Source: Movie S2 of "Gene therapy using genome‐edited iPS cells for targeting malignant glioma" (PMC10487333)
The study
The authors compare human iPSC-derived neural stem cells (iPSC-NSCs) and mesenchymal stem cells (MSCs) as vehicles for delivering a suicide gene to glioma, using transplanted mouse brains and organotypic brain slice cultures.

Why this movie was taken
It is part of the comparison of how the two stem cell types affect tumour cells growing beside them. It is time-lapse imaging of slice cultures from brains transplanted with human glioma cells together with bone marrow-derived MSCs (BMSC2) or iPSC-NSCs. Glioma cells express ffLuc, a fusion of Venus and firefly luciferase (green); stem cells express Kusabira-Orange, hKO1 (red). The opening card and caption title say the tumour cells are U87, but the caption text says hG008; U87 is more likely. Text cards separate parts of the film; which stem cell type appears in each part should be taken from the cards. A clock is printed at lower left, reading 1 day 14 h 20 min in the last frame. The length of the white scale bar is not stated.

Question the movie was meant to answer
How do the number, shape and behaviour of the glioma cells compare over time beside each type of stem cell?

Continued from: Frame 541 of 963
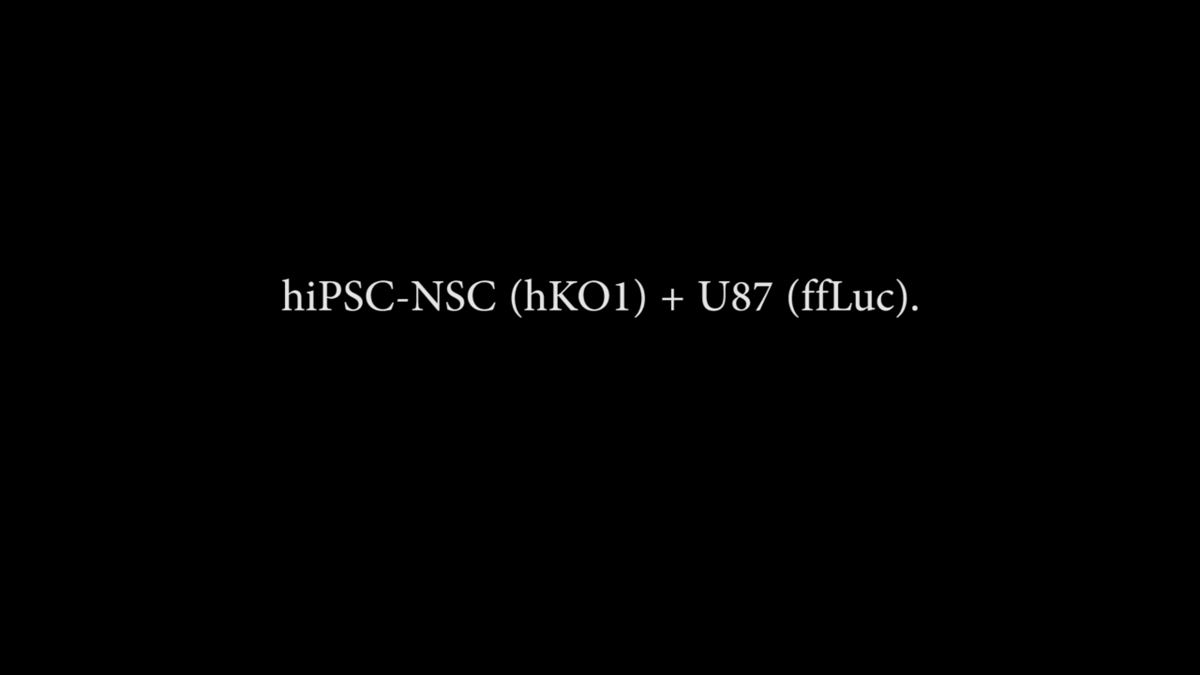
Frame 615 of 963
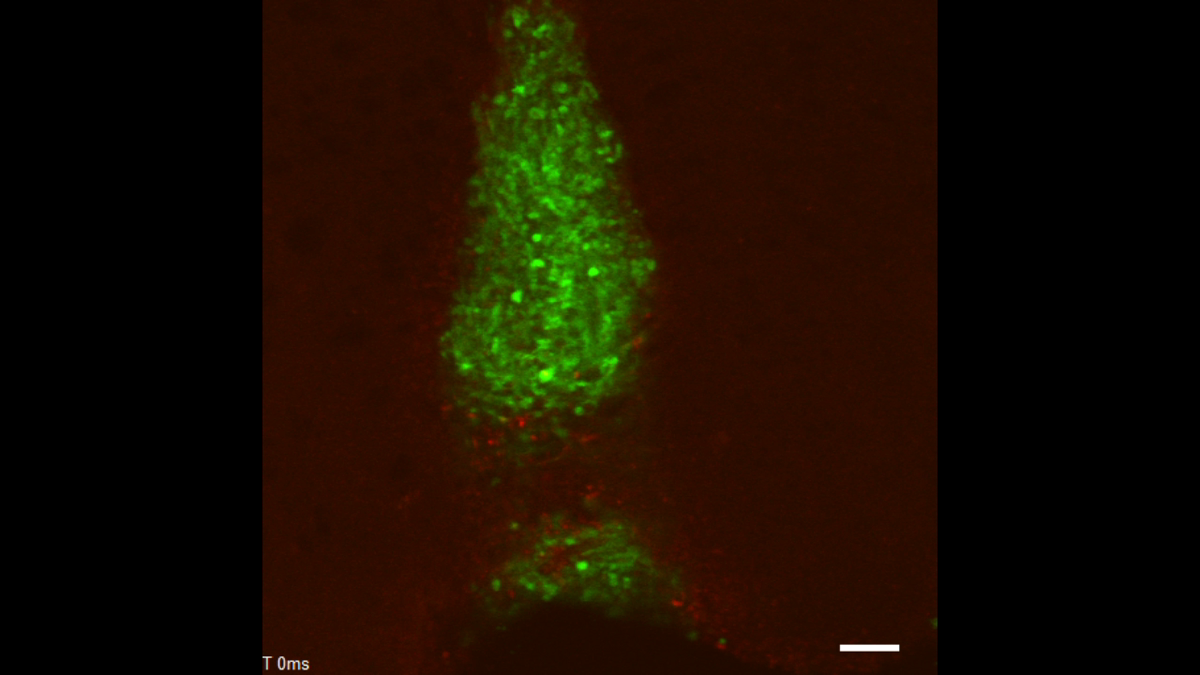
This new slice starts its own clock at 0, so it gives the baseline for the iPSC-NSC pairing. The glioma cells form a tapered, densely packed column, perhaps shaped by the injection track, plus a smaller group bordering a dark void that could be a ventricle or the slice edge. The column's flanks are fairly smooth, with few separate invaders in the surrounding brain. Because ffLuc is less saturated than in the MSC slice, individual cells can be seen: many short or mesh-like, some bright and rounded, which could be mitotic, stressed or dying. In the smaller group, several are elongated and parallel, as if already guided by tissue fibres.

The iPSC-NSCs appear as small hKO1 spots and fine threads, mostly between the two glioma groups and beside the void, with few inside the column. None resembles the large, stretched MSCs. The fainter speckle along the flanks may be fine processes, debris or background. This placement could reflect migration or deposition, and restraint cannot be judged yet.

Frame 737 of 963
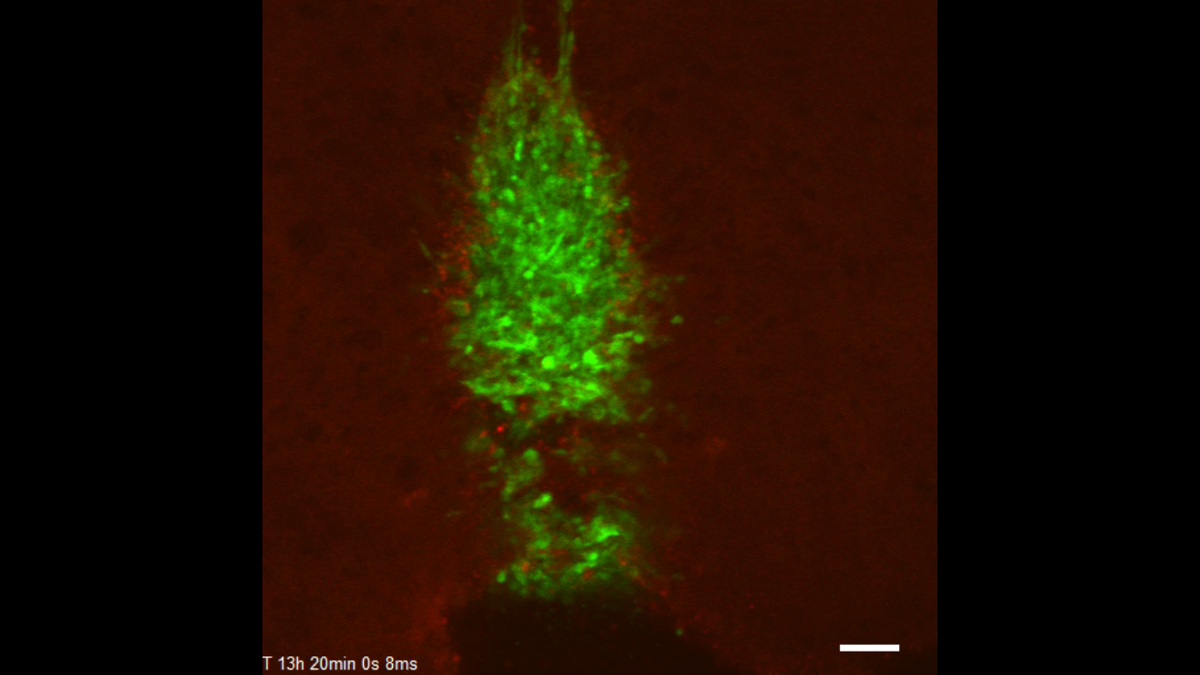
The glioma cells are pulling their column together while beginning only short-range invasion. Over 13 h 20 min the tapered end draws back by about one scale bar, leaving two thin ffLuc strands where its sides had been. The base barely moves, which favours contraction of adherent cells over slice drift; the strands are probably cells still gripping the track walls. Inside, cells become longer and lie more parallel near the base, and from about 6 h 40 min others begin to fill the gap toward the smaller group, forming a partial bridge.

Along the flanks, cells extend short spikes and a few step out, but less than one scale bar, against about four beside MSCs at a similar time. Meanwhile the iPSC-NSCs seem to sort: hKO1 spots first become visible throughout the column, most densely at about 7 h, then thin inside it while gathering as a rim along both flanks. The stem cells or their processes are probably squeezed or crawling outward as the glioma packs together, although focus and brightening ffLuc could hide some inside. Restraint is plausible, but starting tumour and tissue differ.

One bright rounded body near the base persists throughout, too long for normal mitosis; it also carries hKO1 at first, so overlap or engulfment is possible.

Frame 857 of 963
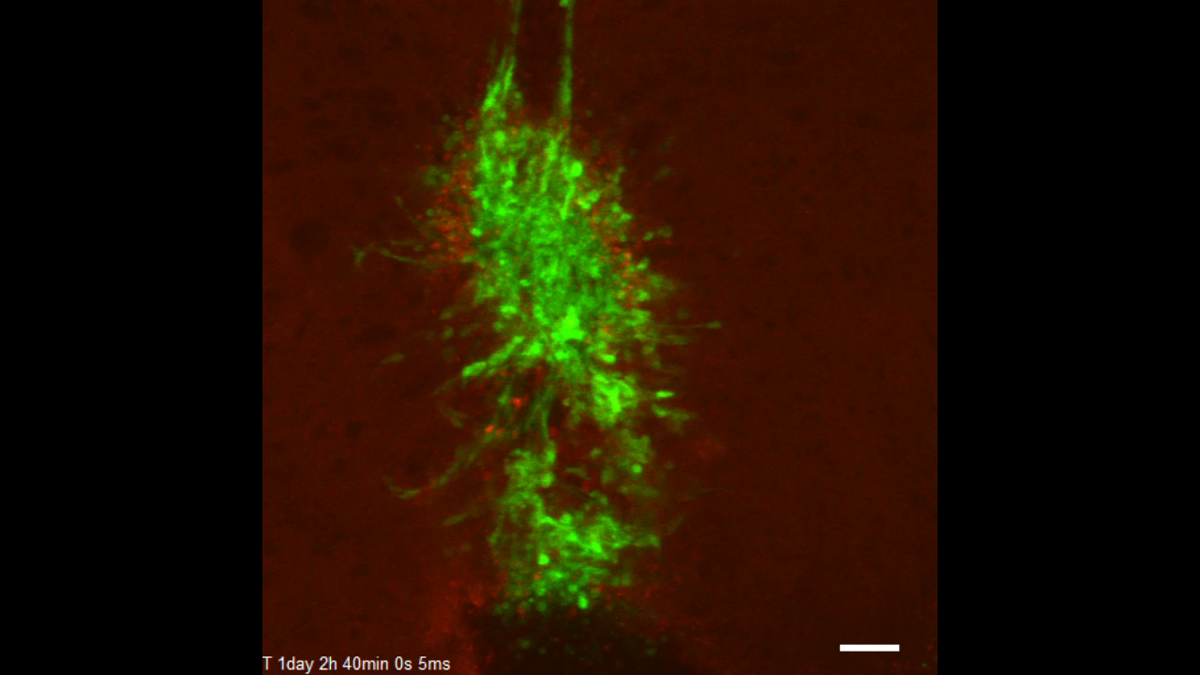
The glioma cells now contract and invade at once. Over 13 h 20 min the column shortens from both ends: the tapered end draws back by about another scale bar, its trailing strands stretch, and the formerly broad base rises and narrows into a waist. Its ffLuc area changes by less than about 5%, so the column is being reshaped rather than lost. Adhesion and actomyosin tension probably drive this, with thin parallel strands spanning to the smaller group, which also becomes denser. At that group's edge a cell rounds up at about 20 h and is two-lobed by 21 h, probably dividing.

From about 20 h, thick spindle-shaped cells splay from the base, a curved stream lengthens beside the gap, and by 26 h 40 min a long, branched-tip process reaches about two scale bars from one flank. Invasion beside iPSC-NSCs is therefore delayed and sparser than beside MSCs rather than absent, which weakens my suggestion of restraint.

The hKO1 rim stays along both flanks, where rounded and elongated glioma cells lie among it and some extend beyond it, so it is no complete barrier. Secreted inhibition, or simply different tissue and starting tumour, could explain the slower spread.

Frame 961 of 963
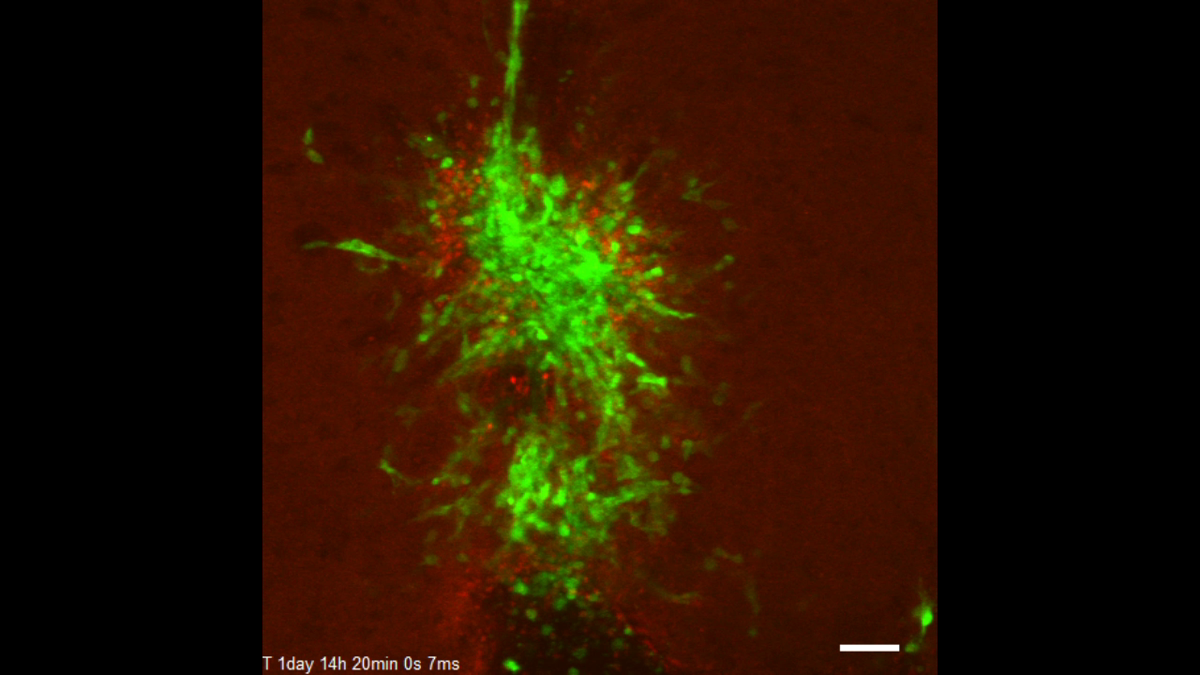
The glioma mass keeps drawing in lengthwise and broadens across its middle, while individuals escape farther, now about three scale bars from the column. One of the two trailing strands thins and is gone by about 32 h; the shoulder it held then sinks inward, as expected if adhesive tension was released, while the other strand persists. The smaller group draws toward the column, leaving loose, rounded cells over the void that may be detached or dying.

The long process seen earlier proves to be a leading process: its cell body moves out along it and leaves the flank. Farther out, a leader swells at its front by about 35 h 40 min and then draws its body up, while a second cell follows along the same path; the two meet by 38 h 20 min, so their pairing is not a division. Between base and smaller group, another cell rounds up at about 37 h 40 min and ends as adjoining bodies, probably dividing.

The hKO1 rim brightens beside the column and more spots show among its cells, with glioma cells still beyond it. Beside iPSC-NSCs, U87 therefore survives, contracts and invades, but slowly and sparsely, without the bulky lobes formed beside MSCs. That fits less support, but different starting tumours and tissue prevent proof.

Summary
U87 glioma cells balance two forces in living brain slices: adhesion and probably actomyosin tension pull them into a mass, while individual migration carries them into brain tissue. Division adds to both.

Beside MSCs, a packed tumour sent out individual invaders by 5 h 20 min, and these reached at least four scale bars by 13 h 40 min. Invaders rounded up and divided from about 8 h onward. Spindle-shaped cells formed streams by 18 h, dense islands appeared by 25 h, and these fused with the core into bulky lobes by 36 h 40 min. Compaction continued to 43 h. Individual MSCs dispersed from a cluster, stretched, shortened and moved, and their contacts with the tumour were temporary.

Beside iPSC-NSCs, in a separate slice, a smaller glioma column first shortened, with only short-range invasion by 13 h 20 min. Spindle cells splayed outward from about 20 h, and a few migrants reached about three scale bars by 38 h 20 min. Small hKO1 spots appeared within the column, then gathered as a rim along its flanks, but glioma cells passed beyond them.

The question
The movie answers partly. Beside MSCs, the ffLuc-occupied area rose from about 32% to 60% of the field, many spindle-shaped cells invaded early, and dispersed cells coalesced into lobes (frames 153, 275, 483). Beside iPSC-NSCs, the glioma cells survived, became more elongated and invaded later and more sparsely; ffLuc area rose only from about 11% to 15%, while the column shortened and no bulky lobes formed (frames 615, 737, 857, 961). Brightness and focus also affect these areas.

Total cell numbers cannot be compared because ffLuc saturates beside MSCs. At least seven divisions can be followed there (for example frames 233–243, 321–331 and 381–393) and only two probable ones beside iPSC-NSCs, but dense packing hides many, so these are not rates. The difference fits more support from MSCs or less from iPSC-NSCs, but starting tumour size, tissue and stem-cell distribution differ, and neither pairing has a glioma-only control. In the paper's movie of CD-NSCs without prodrug, a different glioma, hG008, still spread and brightened, so NSCs alone do not stop glioma. One slice each cannot establish cause.

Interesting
1. Beside MSCs, glioma cells dispersed and then gathered into new masses (frames 275–483). Invasion may therefore seed tumour lobes through reaggregation as well as growth. I am fairly sure of the coalescence, and that invaders divide, but not of division's share. Sparse nuclear labelling with tracking, with and without cadherin or myosin blockade, would separate them.

2. The column beside iPSC-NSCs shortened while its area stayed nearly constant and strands remained at its retreating end. When one strand was lost by about 32 h, its shoulder sank inward, suggesting the strands bear tension. I am moderately sure; laser-cutting a strand and measuring recoil, or inhibiting myosin II, would test this.

3. hKO1 spots became visible inside that column by about 7 h, then thinned there as a rim built up along its flanks (frames 659–769). Glioma cells may be sorting stem cells out by stronger mutual adhesion, or stem cells may be leaving; brighter ffLuc or focus could mimic this. The spots are roughly two-thirds as wide as glioma bodies and resemble the hKO1 NSCs in the paper's other movies, so small cells are likely, but fragments taken up by host microglia are not excluded. It matters for suicide-gene delivery. Depth stacks over time, with human nuclear markers, cleaved caspase-3 and Iba1 staining, would distinguish them.

